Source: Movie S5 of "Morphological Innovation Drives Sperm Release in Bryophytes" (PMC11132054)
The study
The authors study how antheridia, the male organs that hold the sperm cells, behave in water. They compare the moss Physcomitrium patens, whose antheridia are naked, with the liverwort Marchantia polymorpha, whose antheridia are embedded in the tissue of a receptacle and surrounded by other cells. They use imaging, cell wall measurements and mutants.

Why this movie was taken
It belongs to the liverwort part. A mature M. polymorpha antheridium was isolated from the antheridiophore and filmed in pure water, without its surrounding tissue. The genotype is not stated for the movie; it is presumably wild type (Cambridge strain). It is a single colour transmitted-light view with no fluorescent marker. An antheridium has an outer layer of jacket cells enclosing the sperm-forming contents; only part of the organ is in view. Scale bar 100 µm. The frame interval and total duration are not given, and no clock is printed.

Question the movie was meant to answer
What happens over time to an isolated antheridium, its jacket cells and its contents in water?

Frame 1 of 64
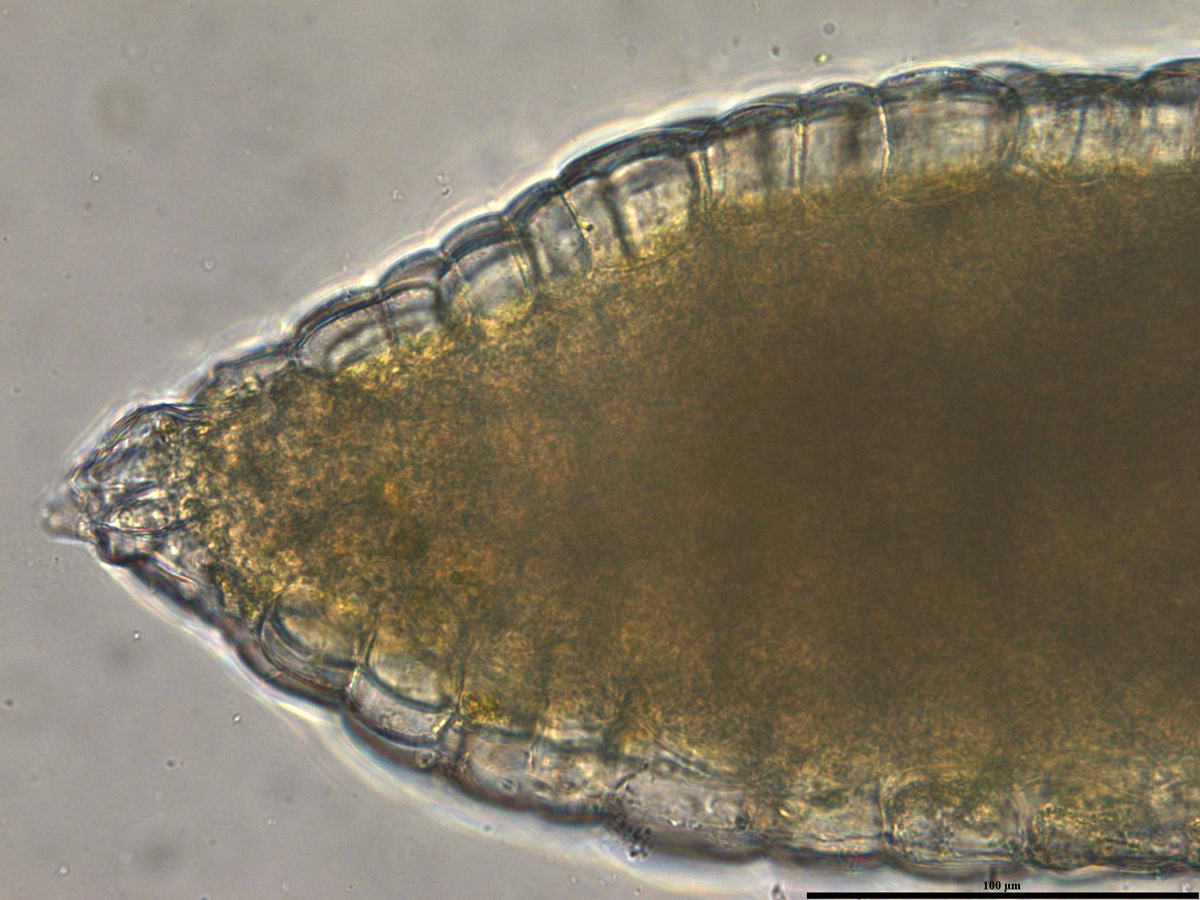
The antheridium is still closed, with a single layer of living-looking jacket cells wrapped around a dense mass of sperm or late sperm-forming cells. The jacket cells are large and clear, as expected if a water-filled vacuole occupies most of each one. Their outer walls bulge between the side-wall junctions, which suggests turgor. The contents are packed tightly enough to block most of the light, and their fine granular texture does not resolve single sperm. The jacket converges on a pointed end, probably the apex, though a stalk remnant cannot be excluded. No sperm cloud lies in the water outside it.

In the intact plant, each antheridium sits in a chamber of the receptacle that opens through a pore, and wetting leads to discharge of biflagellate sperm. Pure water has a higher water potential than the cell sap, so water should enter the jacket cells by osmosis until wall tension balances it. Water may also hydrate the contents, including any mucilage around the sperm.

With the receptacle tissue gone, nothing outside braces the jacket. The experiment therefore asks whether the organ can deform, open and expel its contents on its own, and whether pressure comes from swelling jacket cells, swelling contents or both.

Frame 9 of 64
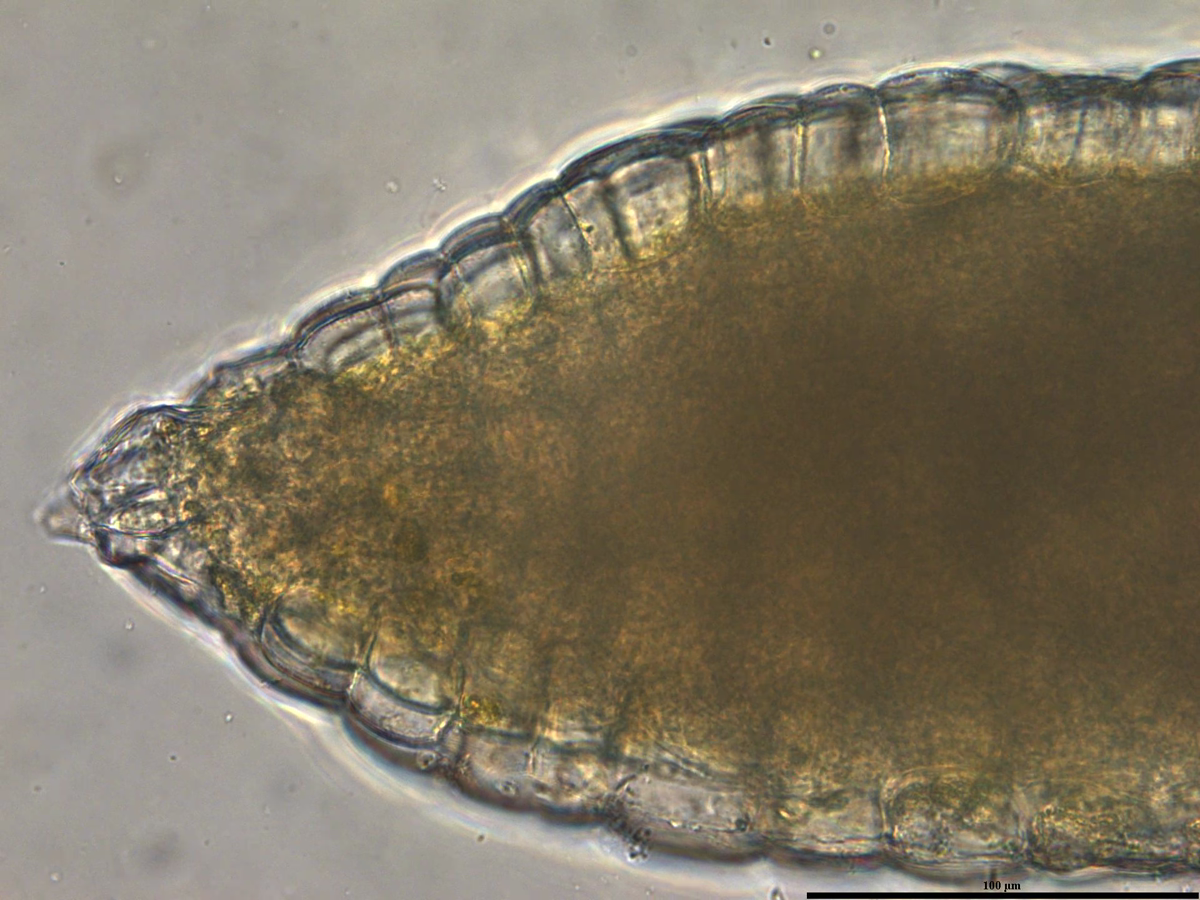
The antheridium stays closed and holds its shape, so contact with water has not yet produced any visible opening. The jacket cells keep the same outlines, wall junctions and depth on both flanks, and no sperm mass has appeared in the water outside. Water may still be entering, but any swelling is too small to see, either because the jacket cells are already near full turgor or because their walls resist stretching.

The only hint of change is at the pointed end, where the small clear projection reaches very slightly farther out while the cells behind it stay in place. This could be early yielding or hydration of material at the tip, but loose particles nearby drift a similar distance, so passive movement of a loosely attached remnant is equally possible. The contents remain dense and show no clear flow toward the tip, so there is no evidence yet that pressure is driving them out.

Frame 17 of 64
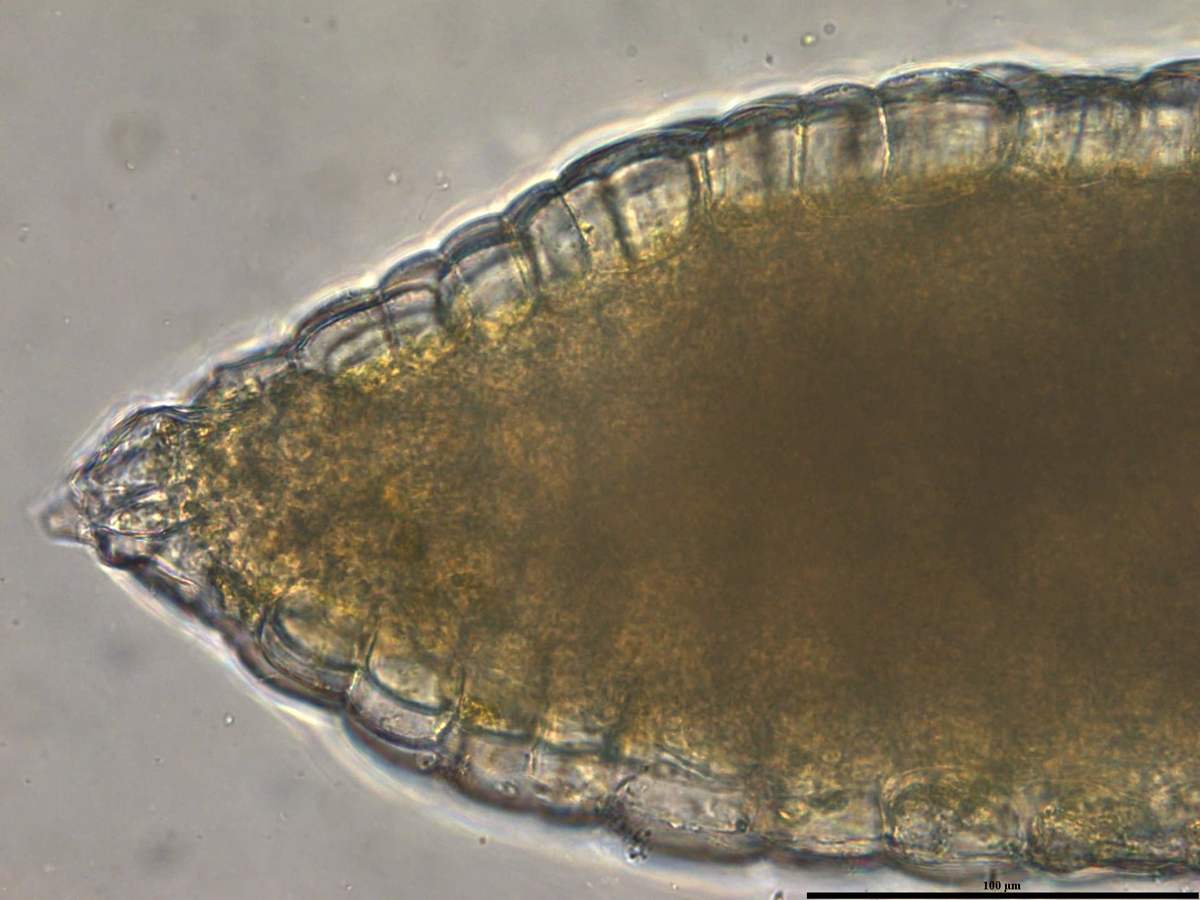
The antheridium remains closed, and its jacket still holds the contents without visibly yielding. The jacket cells on both flanks keep the same depth, bulge and side-wall junctions, and the boundary between them and the sperm mass has not shifted. If water is entering, the walls are taking up the load with almost no stretch. That fits an organ where pressure could build before any release, but pressure cannot be read from shape alone, and an organ already at water balance would look the same.

The clear projection at the pointed end has a slightly longer, fainter outer edge, continuing the earlier trend while the cells behind it stay fixed. Slow hydration of wall or mucilage at the tip is possible, but the change is tiny and nearby particles also shift, so passive movement is not excluded. The granular contents show no sustained flow toward the tip, and no sperm have emerged.

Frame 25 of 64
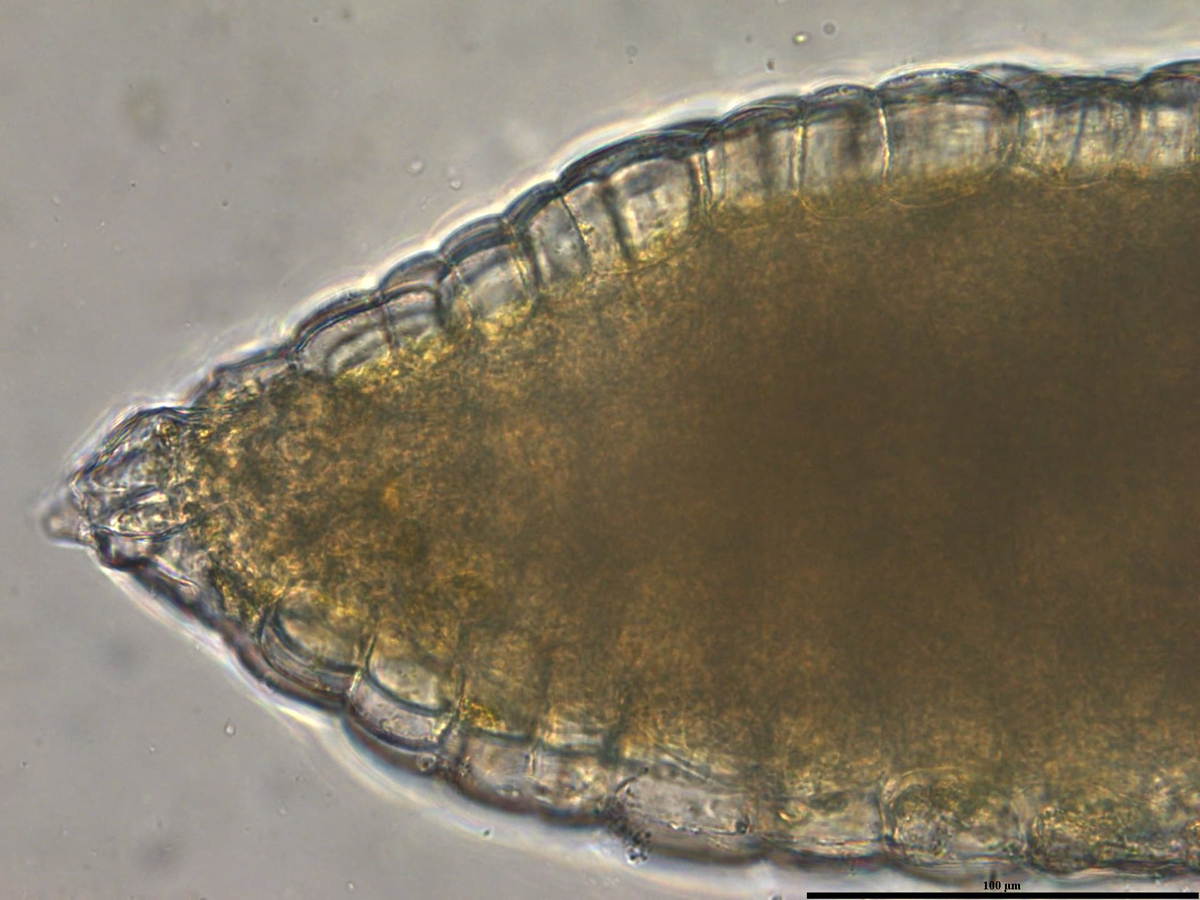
The antheridium is still closed, and its jacket still holds the sperm mass without measurable deformation. The jacket cells keep their depth, bulging outer walls and side-wall junctions on both flanks, with none collapsing, detaching or bursting. Pure water alone has therefore not disrupted this unsupported cell layer so far. The cells are probably at or close to the point where wall tension balances osmotic water entry, although slow pressurisation against stiff walls would look the same.

The small projection at the tip no longer lengthens; its faint outer edge lies slightly closer to the organ than before, while particles in the water keep drifting. This weakens the earlier suggestion of progressive hydration or yielding there and favours a loosely attached remnant moving passively. The contents near the tip keep much the same granular pattern, with no flow toward the tip and no sperm outside, so discharge has not begun.

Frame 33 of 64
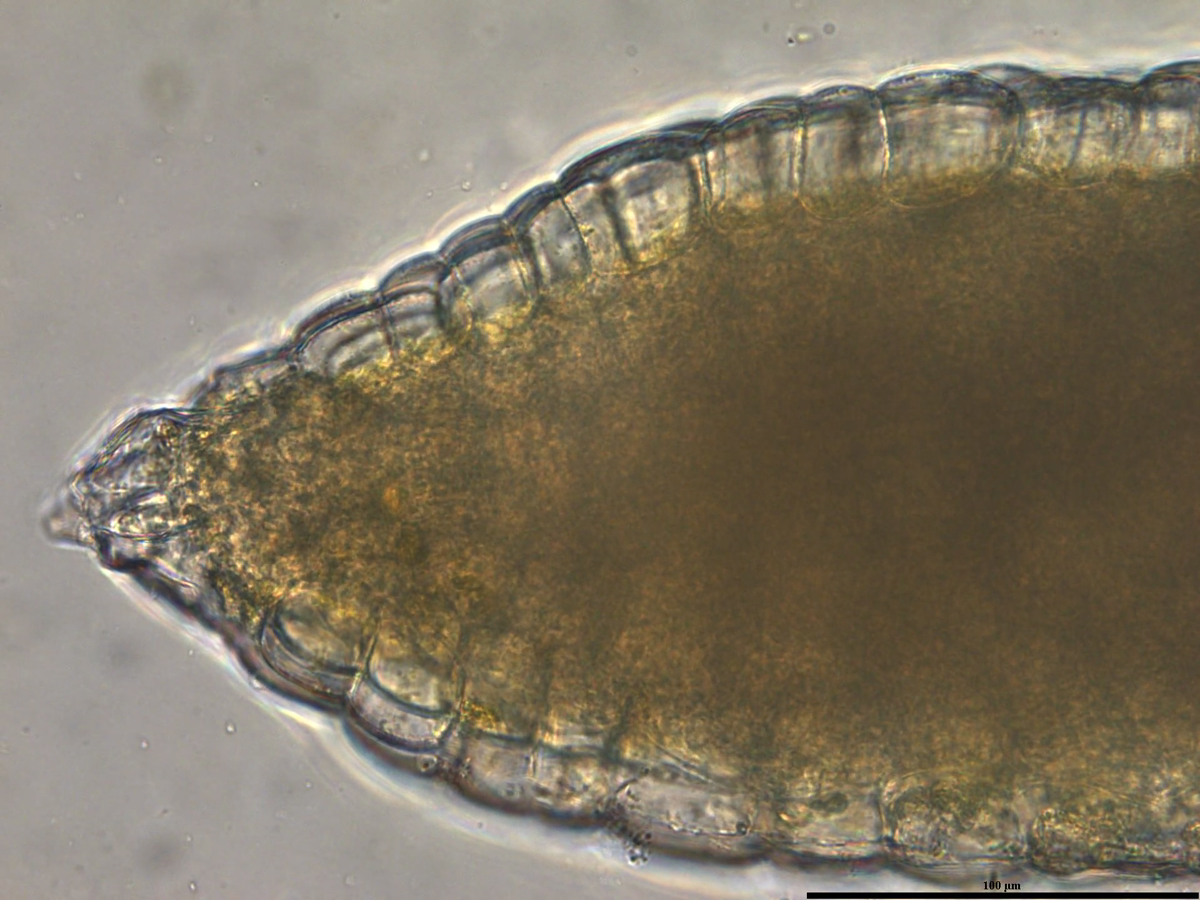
The antheridium did not visibly change over this interval: the jacket cells keep their depth, bulging walls and side-wall junctions, the tip stays shut, and no sperm have emerged. The projection at the tip also holds its position to within its earlier wavering, which further supports a passive remnant over a site that is starting to open.

About halfway through the movie, water contact has triggered neither jacket rupture nor progressive swelling. Turgid jacket cells can therefore coexist with a closed organ, probably because their walls and the sealed tip withstand whatever pressure the jacket and contents generate. Loss of the surrounding receptacle tissue might also matter, since those cells could normally press on the antheridium or help it open, but this movie has no intact organ for comparison. Slow pressure build-up, or contents not yet ready for release, remain possible. The sperm mass shows no net flow toward the tip, and swimming cannot be resolved inside it.

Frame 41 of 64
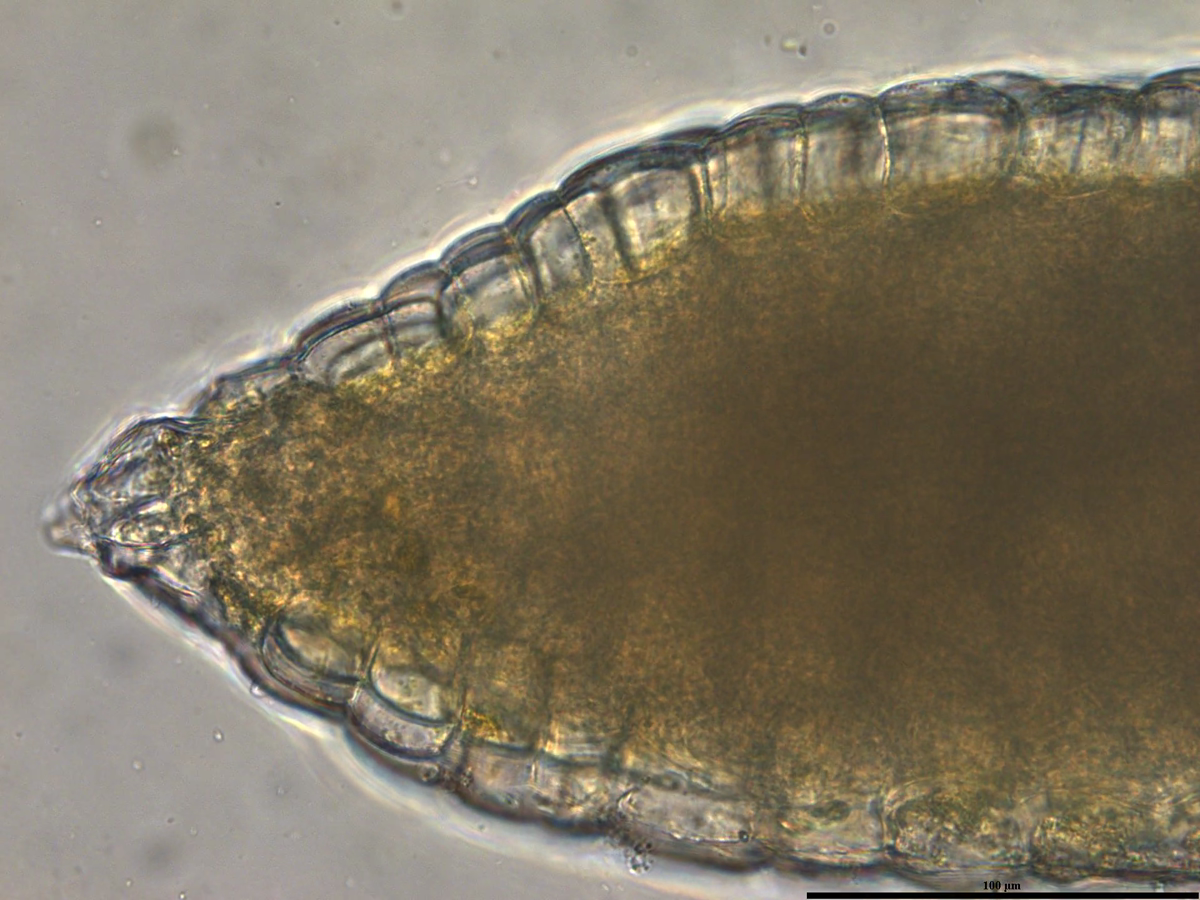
The antheridium holds steady at first, then begins to slide sideways as one body. From about frame 37 the tip, both flanks and the contents creep in the same direction, and in the last step alone they all jump by about 1.2 µm, giving roughly 2.2 µm over the interval. Because the two flanks differ by no more than about 0.2 µm, the organ is being displaced and neither narrows nor swells. A beaded thread in the water beside one flank does not follow the organ sideways, so the whole field is not shifting.

The cause of the movement is not visible. A slow roll or settling of the unanchored organ, or a nudge on a part out of view, would all fit, and none needs a pressure change inside it.

The jacket cells keep their bulging walls and side-wall junctions, so none has visibly burst or collapsed. The tip stays shut in view, and no sperm have emerged beside it. Fine threads are a little clearer near the inner face of the jacket; they are possibly slender sperm, but a small change of focus or tilt could explain them too.

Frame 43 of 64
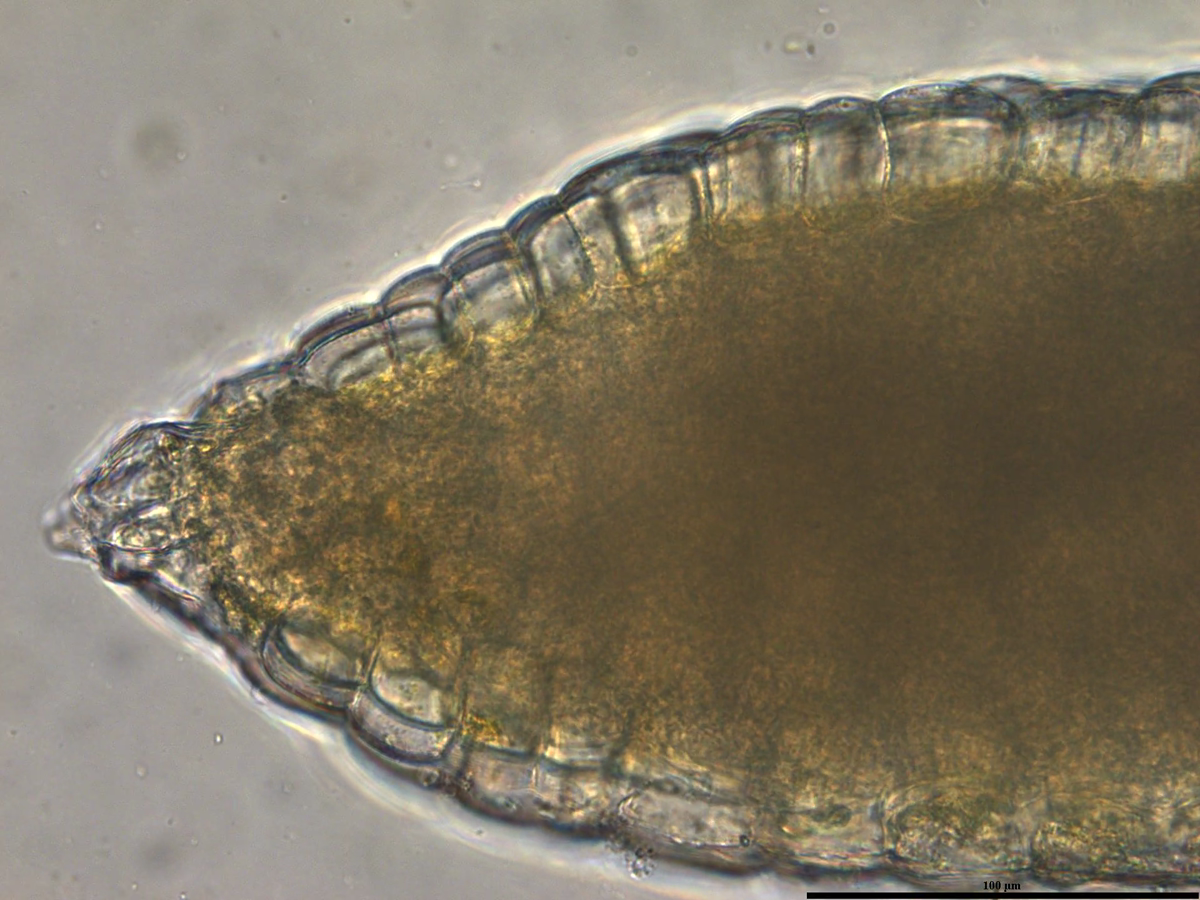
The antheridium keeps sliding sideways without changing shape. Both flanks, the tip and the contents near the midline each move another 1.1–1.2 µm in the direction already begun, so the jacket is not closing in on its contents. The thread in the water beside one flank moves less than the organ and not in step with it, which again suggests that the organ itself is being displaced, by rolling, settling or a push from its unseen part.

The jacket cells keep their depth, side walls and bulging outer walls, so the layer travels as a unit and shows no sign of losing turgor. The sperm mass is carried along with it and does not flow within the jacket. The tip shows no opening, and there is no sperm mass outside. The thread in the water was already there, so it does not show new release.

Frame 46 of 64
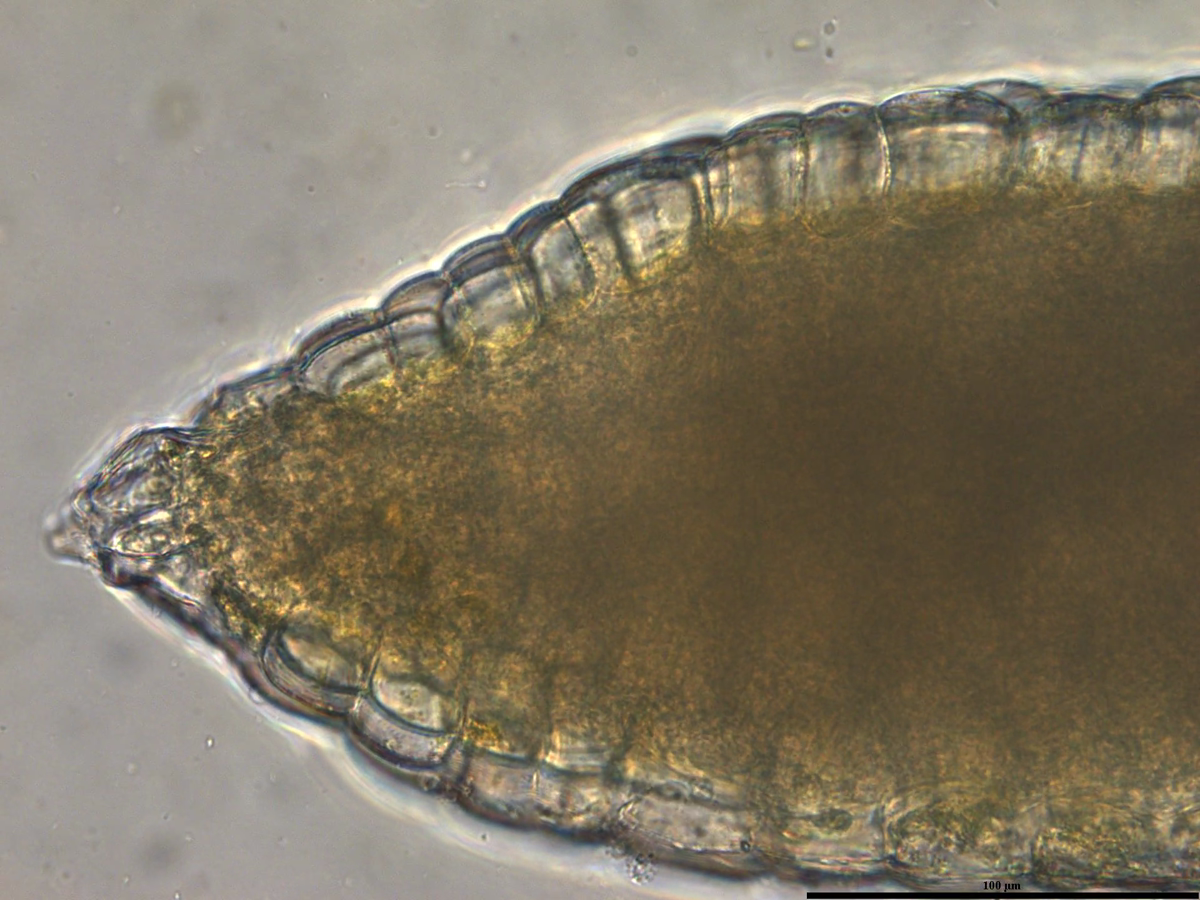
The antheridium goes on sliding sideways as one body, by about 1.3–1.5 µm over these three frames. The flanks agree to within about 0.15 µm and the granular contents and tip move with them, so jacket and sperm mass are displaced together and the interior shows no loss of volume. The thread in the water just outside the jacket drifts mainly along the organ and hardly follows its sideways movement, so the organ is moving relative to the water beside it.

The jacket cells keep their bulging walls, side walls and depth, so they probably remain turgid. Steady motion at this slow pace fits a loose organ rolling or settling; nothing in it calls for muscle-like contraction or pressure release, which a walled jacket would show as a change of shape. The tip stays closed and no sperm mass appears in the surrounding water.

